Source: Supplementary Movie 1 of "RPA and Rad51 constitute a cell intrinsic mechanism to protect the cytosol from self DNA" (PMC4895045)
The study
The authors study how human cells handle short single-stranded DNA (ssDNA), such as the fragments made during DNA repair, and how its location in the cell relates to innate immune activation. One approach is to microinject fluorescent ssDNA into the nucleus or cytoplasm of living cells and follow it.

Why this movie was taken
It follows a living HEK cell (the text uses HEK293T) with two nuclei, only one of which was microinjected. Red is a 30-base ssDNA oligonucleotide labelled with ATTO647N. Green is co-injected FITC-dextran, a tracer that marks the injected compartment; red and green together look yellow to orange. Single panel, confocal fluorescence. The printed clock runs from 0.0 to 27.0 min over 55 frames, about 0.5 min apart; the caption says 30 min. No scale bar is visible in the frames seen. Another bright red and green object at the lower edge is not explained in the caption.

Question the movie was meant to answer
Where are the ssDNA and the dextran signals over time after injection into one of the two nuclei, and does either distribution change?

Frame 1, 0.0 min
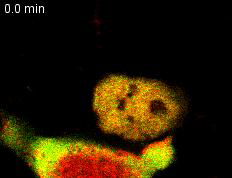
In this binucleate HEK cell, two nuclei share one cytoplasm, so any ssDNA leaving the injected nucleus could reach the other through the cytosol. Nuclear pores normally let small molecules diffuse through and hold back large inert ones. A 30-base oligonucleotide, roughly 10 kDa, should be small enough to pass unless something holds it. Nuclear RPA is a plausible anchor, since it binds ssDNA tightly over about 30 bases. Retention matters because ssDNA in the cytosol can be degraded by the exonuclease TREX1 or, in some settings, stimulate innate immunity. FITC-dextran, presumably too large for the pores, reports whether the envelope is intact.

At the start, the injected nucleus holds both molecules, mixed throughout the nucleoplasm and ending sharply at most of its border. Nucleoli largely exclude both, leaving several dark pockets, probably because they are so densely packed; the largest keeps about a third of the nucleoplasmic ssDNA signal but only a fifth of the dextran. The surrounding cytoplasm and the second nucleus show no clear signal, so neither can be outlined yet.

The object below looks like a neighbouring cell injected in its cytoplasm: dextran fills the cytoplasm but spares a centre, probably its nucleus. ssDNA is in both, still slightly weaker in that centre than in the brightest cytoplasm. If this reading is right, ssDNA has already crossed that envelope where dextran could not, so the envelope alone would not confine it, but it is not yet concentrated there.

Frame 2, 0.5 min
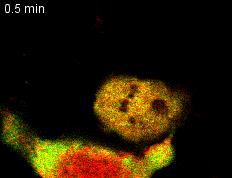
Over this half minute the injected nucleus keeps both cargoes: ssDNA and dextran stay mixed through the nucleoplasm at the same balance, and no ssDNA appears in the surrounding cytoplasm or reveals the second nucleus. The nucleoli still exclude both, and the slight change in nuclear outline is most likely small movement or a focus shift, since its dimmer end fades without ssDNA separating from dextran.

That stability is mildly informative. In other cells, inert molecules of around 10 kDa cross nuclear pores within seconds to a few minutes, so a freely diffusing 30-mer might already have begun to leak. Binding to RPA or other nuclear proteins would slow it, but 30 seconds cannot rule out slow escape, and cytosolic ssDNA diluted or degraded below detection would also be missed.

The neighbour is changing faster. The ssDNA signal in its presumed nucleus rises by about a tenth while its cytoplasm does not brighten, and dextran stays largely out. The nucleus is probably still taking up ssDNA through its pores and holding it. In MCF-7 cells, oligonucleotides with a different backbone injected into the cytosol likewise accumulated in the nucleus within five minutes while a 70 kDa dextran stayed out (PMC6344898).

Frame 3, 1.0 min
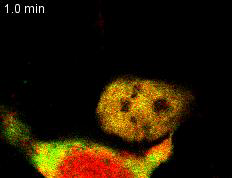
The injected nucleus still holds ssDNA and dextran together a minute in, with no clear loss of either and no ssDNA lighting up the shared cytoplasm or the second nucleus. It has shifted slightly and its dimmer end tapers more, but its nucleoli move along with it and both cargoes fade together there, so this is movement or a change in focal plane rather than selective ssDNA escape.

The neighbour's presumed nucleus keeps gaining ssDNA: its signal is now about a quarter above the start and has reached or slightly passed that of its cytoplasm, while dextran stays low. Uptake followed by binding fits, since diffusion alone would stop once the two sides were level. The cytoplasm still carries ssDNA alongside dextran, so uptake is incomplete. The lobe beside the injected nucleus is also becoming richer in ssDNA relative to dextran. Cytoplasmic flow, uneven binding or a thinner optical slice could explain that.

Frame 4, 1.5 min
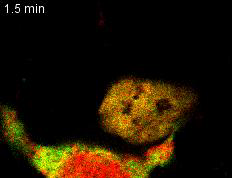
The injected nucleus keeps its ssDNA and dextran through 1.5 minutes, and neither the shared cytoplasm nor the second nucleus has gained a visible signal. Both cargoes look weaker by about a sixth, but the neighbour's cytoplasm dims as well and the nucleoli look less crisp, so focus drift or bleaching explains this better than export. Leakage would be expected to take ssDNA preferentially and leave the nucleus relatively dextran-rich, and that is not what it shows.

The nucleus has also shifted slightly with its nucleoli, and its outline has become more angular. The neighbour's lobe and thin process change shape at the same time, probably ordinary cell movement plus the change in optical slice.

That lobe has turned steadily more ssDNA-dominated since the start, mainly because its dextran has fallen while its ssDNA has held better. Dextran-bearing cytoplasm may be withdrawing from it, ssDNA may be binding there, or the slice may be settling on an ssDNA-rich part; directed flow need not be involved. The neighbour's presumed nucleus holds its ssDNA while the cytoplasm around it dims, so its contrast between compartments has grown.

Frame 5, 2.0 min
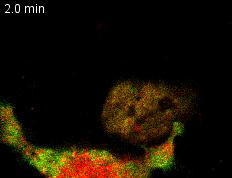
The injected nucleus now gives a clearly weaker signal, but ssDNA and dextran fall together. Selective ssDNA export should leave dextran behind, and a torn envelope should spill both into the shared cytoplasm, yet neither that cytoplasm nor the second nucleus becomes visible. The nucleus dims more than the neighbour, so uniform bleaching is not enough. The nucleus has probably shifted partly out of the optical slice, as its softer border suggests, although a leak diluted below detection remains possible. A small ssDNA-rich patch near one nucleolus could be local binding, but one noisy frame cannot establish it.

The neighbour now shows a thin neck ending in a dextran-containing knob beside the injected nucleus. A faint trace was already there, so this cytoplasmic protrusion may have extended, swollen or simply come into focus. It appears continuous with the neighbour's lobe, so its dextran need not have come from the injected nucleus. The neighbour's presumed nucleus remains ssDNA-rich, with a less sharply defined edge.

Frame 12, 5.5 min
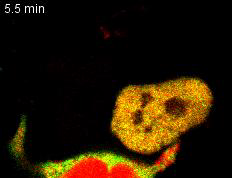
The injected nucleus has kept both ssDNA and dextran through 5.5 minutes. Its signal is stronger than at the start, its border is sharp and its nucleoli are crisp. Brightness came back abruptly part-way down the image at 3.0 minutes, so the dimming at 2.0 minutes was a focus change rather than loss. The suspected ssDNA-rich patch is gone, with a small nucleolus at about that site, so it was probably noise. Retention now outlasts the seconds to minutes that free 10 kDa molecules usually need to cross pores. This favours binding, plausibly to RPA, though the movie does not identify the anchor. The second nucleus was blank at 3.5 minutes even though the injected one was in sharp focus; by 5.5 minutes a trace of ssDNA lies at its site, at the limit of detection. Faint ssDNA-only wisps lie well away from the injected nucleus, but they are too weak and irregular to count as export.

The neighbour now shows a smooth-edged, ssDNA-filled nucleus inside a dextran-rich cytoplasmic rim, which strengthens the case for nuclear accumulation. Its new cleft may be an envelope fold or a different slice. The lobe beside the injected nucleus has been ssDNA-rich since 3 minutes. It may be a nuclear extension or a local binding site, although dextran is mixed in now.

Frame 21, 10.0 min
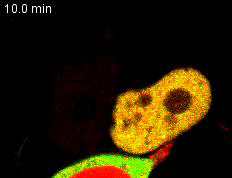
The second nucleus now contains a little ssDNA: beside the injected nucleus, a broad, very faint ssDNA-only shape has emerged, with a dark pocket that looks like a nucleolus. It has been present since 6 minutes and its signal has roughly tripled in the four minutes since, while the cytoplasm stays dark. It carries no visible dextran, which argues against a torn envelope. A small unbound fraction is probably leaving the injected nucleus through pores, crossing the shared cytosol and being captured by the second nucleus. ssDNA spilled during injection could also supply it. Better focus is unlikely to account for it all, because the plane changed once, at 6 minutes, and the rise continued smoothly afterwards. The injected nucleus shows no obvious loss, so retention is strong but perhaps not absolute. It has become longer and indented on the side facing its partner. Its larger, rounder main nucleolus appeared in one step at 6 minutes, so that reflects a different optical slice.

The neighbour's cytoplasm has become more dextran-dominated around its ssDNA-filled nucleus. Part of that change also came with the new slice, but it continued afterwards, consistent with continuing nuclear uptake, though cytosolic degradation could contribute. Its lobe is now ssDNA-rich and nearly dextran-free, favouring a nuclear extension or separate nuclear fragment.

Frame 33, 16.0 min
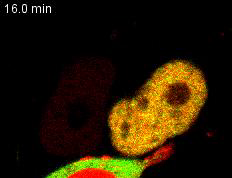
The second nucleus has now taken up enough ssDNA to show its outline and a dark, nucleolus-like pocket. Its signal has about doubled since 10 minutes, climbing at a nearly constant rate and with no visible dextran. The cytoplasm between the nuclei stays dark. Diffusion alone would tend to level nucleus and cytosol, so this contrast suggests nuclear capture, by binding (plausibly RPA) or active import. The ssDNA probably reaches it as a small pool crossing the cytosol. Slow escape from the injected nucleus fits the constant gain well. ssDNA spilled during injection could contribute, but a single spill should be captured quickly and then run out. The rise continued through the softer focus near 13 minutes, so focus does not explain it.

The injected nucleus still holds most of the visible ssDNA together with dextran. Since 10 minutes its ssDNA signal has slipped by about a tenth and its dextran by about a sixth. Bleaching, faster for FITC, would give that pattern, and it does not show selective ssDNA loss, although a small export could be hidden in it.

The neighbour has gained small, persistent ssDNA-rich, dextran-poor patches along its upper edge. Like its lobe, they may be nuclear extensions or fragments, but local binding sites or ssDNA-containing vesicles are also possible.

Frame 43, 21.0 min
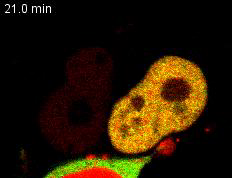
The second nucleus keeps collecting ssDNA up to 21 minutes, still without visible dextran, while the cytoplasm between the nuclei stays dark. Its signal is about a fifth stronger than at 16 minutes, a slower gain than before, so its supply or its free binding sites may be running down. It now shows two lobes and a second nucleolus-like pocket, probably in part a different optical slice.

The injected nucleus still holds most of both cargoes. It dimmed at 19 to 19.5 minutes and recovered by 20 minutes, too quickly for loss and refilling, so that was focus. Its nucleoli retain a weak ssDNA-weighted signal, as the largest did at the start, perhaps because the short oligonucleotide penetrates their dense interior better than dextran, although out-of-focus ssDNA could contribute.

The neighbour's lobe has become a rounded, ssDNA-rich body on a thin neck, with dextran visible at its base. That fits a nuclear fragment or ssDNA-binding body inside a cytoplasmic protrusion, but a continuous nuclear extension now seems less likely.

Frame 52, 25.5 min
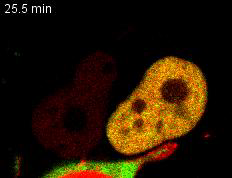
The two nuclei remain very unequal at 25.5 minutes, so exchange through their shared cytoplasm is slow. The injected nucleus still holds its ssDNA and dextran mixed, but both have declined gradually, dextran more than ssDNA. Slow bleaching fits, because dextran also weakens in the neighbour's cytoplasm and appears nowhere new. Its small nucleoli fade and reappear with focus. Strong binding, plausibly to RPA, would leave little free ssDNA to escape. The second nucleus has stopped brightening: its faint, dextran-free pool has stayed level since about 21 minutes, at roughly a fifth of the injected nucleus's displayed ssDNA signal. Its supply may have dwindled, uptake and loss may balance, or bleaching may hide slow uptake. Its narrower upper lobe and additional small pockets could reflect real reshaping or a different slice.

The neighbour's ssDNA-rich body has lengthened from a sphere into a spindle along the injected nucleus, with a dextran-containing strand entering it. This suggests a deformable protrusion with ssDNA-rich contents and makes a sealed nuclear fragment less likely. Of the two main edge patches, the one nearer the injected nucleus has faded and the other remains outside the dextran-rich rim. A bleb or vesicle that shrank or left the slice fits the lost one.

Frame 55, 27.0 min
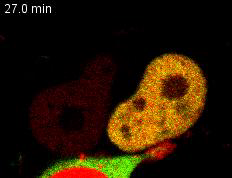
The injected nucleus still holds ssDNA and dextran together at 27 minutes, while the second nucleus keeps only its faint ssDNA pool and the cytoplasm between them stays dark. Retention therefore remains strong, with at most slow exchange. Dextran's retention shows the envelope is still a barrier, and ssDNA's concentration in the neighbour's presumed nucleus argues that ssDNA can cross one. Together these favour nuclear binding or active import over simple trapping, though neither RPA nor a transport receptor is tested here.

The injected nucleus develops a deeper waist facing its partner, whose upper lobe narrows. Small nucleoli fade while another sharpens in the lower lobe, so a tilt or new optical slice could explain much of this reshaping.

The neighbour's ssDNA-rich spindle becomes shorter, broader and ragged, and its dextran strand less distinct, consistent with a mobile protrusion. One edge patch persists throughout, so not all are brief blebs; a stable ssDNA-binding site or attached vesicle is possible.

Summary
Nuclear pores let small molecules pass but block large inert ones, so binding or active transport largely determines where a 30-base ssDNA settles. The injected nucleus kept ssDNA and dextran mixed through its nucleoplasm from 0 to 27 minutes. Dimming near 2 and 19 minutes recovered, so it was focus. After 6 minutes both signals declined slowly, ssDNA by about a fifth and dextran by about a third, most likely through bleaching. Dextran's confinement argues against a torn envelope. The uninjected nucleus was blank at 3.5 minutes, showed a trace at 5.5, then brightened almost linearly from 6 to about 17 minutes, more slowly to about 21, and stayed level afterwards. By 21 minutes it had two lobes and nucleolus-like pockets. It never showed visible dextran, and the cytoplasm between the nuclei stayed dark.

The presumed cytoplasm-injected neighbour supplies the reverse test. ssDNA was in both its compartments at first; its presumed nucleus gained about a quarter in the first minute and filled by 3 minutes while excluding dextran, and its cytoplasm became dextran-dominated. Together these patterns suggest that ssDNA can cross envelopes but is captured in nuclei, plausibly by RPA, which this movie does not test. Other microinjected oligonucleotides entered nuclei without needing ATP and were held by binding there (PMC6344898), which makes binding the simpler explanation.

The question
Both signals stay overwhelmingly in the injected nucleus throughout. The ssDNA distribution changes: a faint, dextran-free pool builds up in the second nucleus and levels off at roughly a fifth of the injected nucleus's displayed ssDNA signal. Dextran shows no detectable redistribution. The kymograph agrees, because signal persists inside the injected nucleus as its edge moves, and the late dark band is its nucleolus crossing the line.

The movie answers clearly for strong retention and for a slow gain in the second nucleus, but only partly for transfer. The steady rise through changes of focus argues against a focus effect, and its long duration fits slow escape better than one early spill, but the route is not seen. The display clips dim signal to black and bright ssDNA at its ceiling, so fractions are approximate, and a small loss from the injected nucleus could be hidden in its decline. A dark cytosol cannot exclude a dilute or rapidly degraded pool. The signal also reports the dye, so it cannot prove that the strand is intact or identify what retains it.

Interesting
First, the neighbour carries ssDNA-rich, dextran-poor bodies at its edge and in a mobile protrusion. One edge patch lasts from about 10 minutes to the end; another fades at about 21. They could be vesicles, blebs or cytosolic ssDNA-binding bodies. I am confident they exist but unsure of their identity; membrane, lamin and RPA markers with z-stacks would help.

Second, the injected nucleus goes from oval to elongated and waisted, mostly by 10 minutes, and its partner also looks lobed later. This could reflect crowding or cytoskeletal forces. Confidence is moderate, since the focal plane changed. Its largest nucleolus looks bigger, but most of that came in single half-minute steps with refocusing, so there is no good evidence of growth. Volumetric imaging with lamin and nucleolar markers, including uninjected cells, would test both.

Third, nucleoli in the injected nucleus retain weak, ssDNA-weighted signal from the first frame, with about a third of the nucleoplasmic ssDNA signal but a fifth or less of the dextran. The blurred nuclear border does not show the same bias, and FITC bleaching cannot explain it at the start. Short ssDNA may penetrate nucleoli better than dextran, or bind there. Confidence is moderate for the difference and low for its cause, because ssDNA light from above and below could contribute, and LNA oligonucleotides were reported absent from nucleoli (PMC6344898). Photobleaching recovery inside nucleoli, with swapped dyes and a size-matched inert tracer, could distinguish these.

